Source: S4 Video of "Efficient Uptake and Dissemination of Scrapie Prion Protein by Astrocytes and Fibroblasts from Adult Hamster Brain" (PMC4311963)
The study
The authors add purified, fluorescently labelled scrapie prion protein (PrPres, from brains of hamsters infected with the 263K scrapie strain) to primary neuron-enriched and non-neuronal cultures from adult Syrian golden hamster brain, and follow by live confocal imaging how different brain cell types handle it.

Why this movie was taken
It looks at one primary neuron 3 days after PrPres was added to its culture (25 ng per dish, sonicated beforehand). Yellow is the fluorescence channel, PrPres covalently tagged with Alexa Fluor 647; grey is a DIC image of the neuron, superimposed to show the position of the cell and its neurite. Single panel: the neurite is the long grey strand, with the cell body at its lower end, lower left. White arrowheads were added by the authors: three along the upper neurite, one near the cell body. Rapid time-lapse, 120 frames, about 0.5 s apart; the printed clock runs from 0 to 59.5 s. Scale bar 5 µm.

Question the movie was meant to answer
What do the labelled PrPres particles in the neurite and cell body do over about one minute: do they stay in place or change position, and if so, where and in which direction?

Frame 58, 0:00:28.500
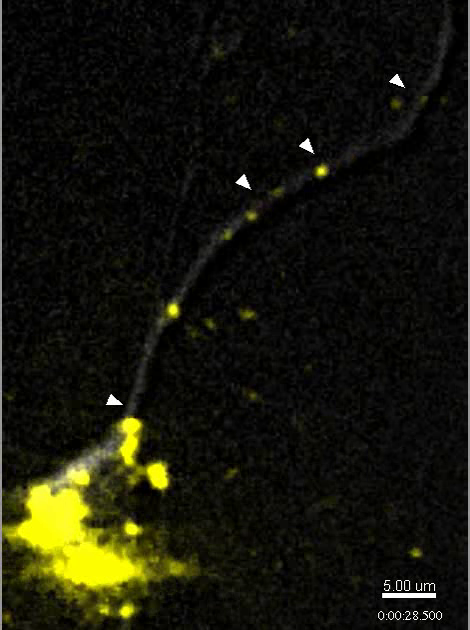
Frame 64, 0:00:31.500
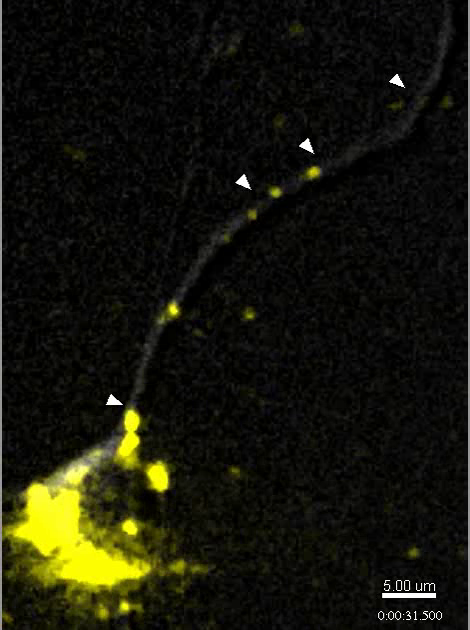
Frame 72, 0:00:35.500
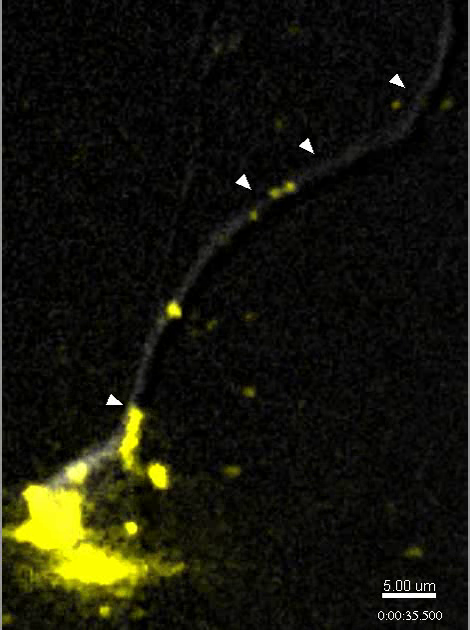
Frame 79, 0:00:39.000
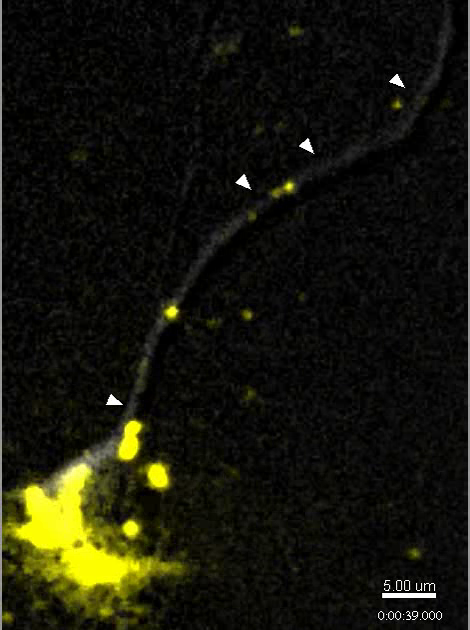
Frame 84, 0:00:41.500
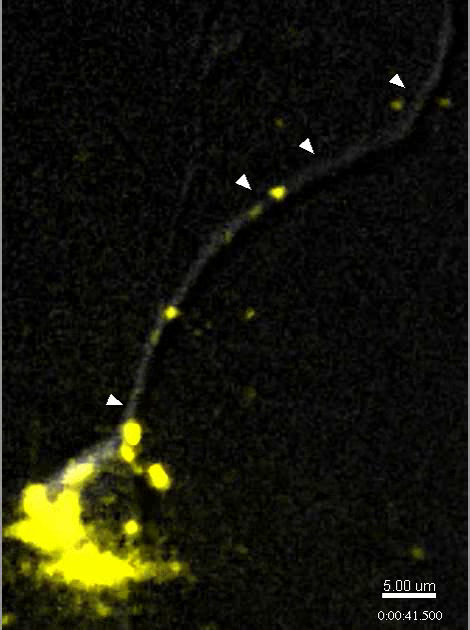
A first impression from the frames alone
The base deposits stretch into a thin column, a dim PrPres carrier appears beyond the tip, and the column recoils, like tubulation and scission. Seen: the base deposits become a long narrow column reaching its farthest outward point at about 36-37 s. A dim particle is then found beyond the tip and runs outward. The column shortens by about 1.2 µm by 39 s and is two rounded bodies by 42.5 s. Known: kinesin can pull tubules from endolysosomes, which then break off as carriers, and released membrane retracts. Inference: stretch, release and recoil fit a small PrPres portion being torn from a larger compartment, not just a pre-existing vesicle leaving a cluster. That would be a way for a neuron to repackage stored prion into a mobile outward carrier. Saturated signal and a near-noise carrier leave departure of a separate vesicle equally possible.

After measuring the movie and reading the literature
A prion speck leaves, then comes back
In one neuron, a row of bright prion-filled bodies at the base of a nerve process lengthened just before a faint speck left it, but the speck turned round within about four seconds and came back, and the images cannot show whether it was torn off or simply departed.

The test that would decide this, whether one membrane joined the speck to the larger body, cannot be run: the bright signal is clipped, there is no membrane label, and the paper says that its time-lapses were denoised as needed. What follows is one event in one neuron.

Neurons that take up scrapie prion protein keep it in bright bodies in the cell body and move small amounts along their processes. The first reader saw a row of such bodies at the neurite base lengthen, release a faint speck and shorten, and suggested that a piece had been torn off.

The sequence is real. The row's outer edge advances about 1.0 µm, peaks at 36.5 s, and retreats 1.25 µm by 39 s. A speck, first seen touching the tip, travels about 6.9 µm outward at 1.65 µm/s. None of five parallel lines beside the neurite gives a comparable track, and a neighbouring deposit stays still.

Other measurements weaken the tearing reading. The speck turns at about 41 s and comes back at about 0.8 µm/s, so it is not a lasting outward carrier. The row was formed by two bodies meeting at about 17-18 s, and a waist is visible in 22 of 24 frames around the event, though it is lost briefly afterwards. The tip makes four excursions in the minute, and only one is followed by a traceable outward speck. At 11.5 s the outer body lengthens even more, from 23 to 34 px, and shortens again with no release. Finally, simulated specks within about 0.4 µm of the tip are almost never detected, so a separate vesicle could have been waiting there unseen.

Some evidence goes the other way. No inbound speck is seen beyond that blind zone beforehand. The retraction at release is the fastest of the movie, 0.47 µm/s, but a later one without release reaches 0.38. My earlier support from the sister neuron movie S6 is withdrawn: a strict count found 0 reversals in 6 moving tracks, and the single reversal seen by eye is only an example.

The paper's legend already says that a particle moves from the cell body into the neurite at this arrowhead; the passages and figures I opened do not describe the lengthening or the return. Lysosome budding before the axon, and tubules that lengthen and retract, are known in neurons.

Conclusion: sequence confirmed; cause and mechanism untested. A separate vesicle leaving and returning is more likely (about 0.68) than scission (about 0.25). Interest is low to modest.

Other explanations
1) Budding or scission from the outer body, about 0.25. For: touching signal at f74, shortening as the carrier separates, no earlier carrier beyond 0.5 µm, fastest retraction of the movie. Against: 1 of 4 excursions only; lengthening is not specific (23→34→23 px at f24); no thin thread resolved; a comparable retraction (0.37-0.38 µm/s, f96-97) occurs with no release; 2.5 s is slow for elastic recoil (inference). Membrane continuity not testable.
2) The whole column as one tubule, about 0.03. Against: formed from two bodies, waist in 22 of 24 frames. For: the waist is not found at 28-33 px at f73 and f81-82, and clipping hides fine structure.
3) Noise, drift or compression, about 0.02. Against: 0 of 5 control lines come near the score; nearby deposit stable.
4) Arrival from another focal plane, about 0.02 as the sole cause; single plane, not testable.

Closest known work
Nearest opened: PMC8302662 (Özkan 2021, passages). In cultured neurons lysosomes bud from round or tubular lysosomes; unstable tubules lengthen and retract when fission fails; kinesin-1-powered fission at a pre-axonal region is proposed to precede axon entry. Same: place and order of events. Differs: LAMP1 label and genetic tests; no prion. Left as new: only one unlabelled example with exogenous PrPres cargo, plus its return.
PMC8694590 (passages opened): Arl8b/kinesin-1/HOPS drives axonal entry and fusion of endosomes with mutant PrP. Differs: expressed mutant PrP, fusion not scission.
PMC4311963 (source, opened): PrPres vesicles moving both ways.
Abstract seen in search only: PMC7156633 (kinesin-1 scission of endosomal tubules), PMC11188082 (LRRK2 lysosomal tubules), PMC10203878 (StARD9 tubulation).

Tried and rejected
Noise, drift and compression as causes. Mass balance: thresholded area falls from 717-798 px (f71-78) to 640 px (f79), but was already 653 px at f34 as two bodies, so it follows shape. DIC centre-line failed and was replaced. Aspect ratios in S1/S6 mix touching vesicles with tubes. WITHDRAWN: my first draft said that reversing carriers are common in S6 and used it as support. A strict count found 0 reversals in 6 moving tracks; only 11 tracks reached 15 frames because particles cross, so it is a weak test, and I had not shown that it detects a known reversal. By eye one particle seems to leave a resting spot (f5-7), run towards the soma and return (f19-21). The S6 body growing 50→63 px then splitting at f4 is one event and fits either fission or separating vesicles; it is not used. WITHDRAWN too: lengthening of the outer body as evidence specific to budding.

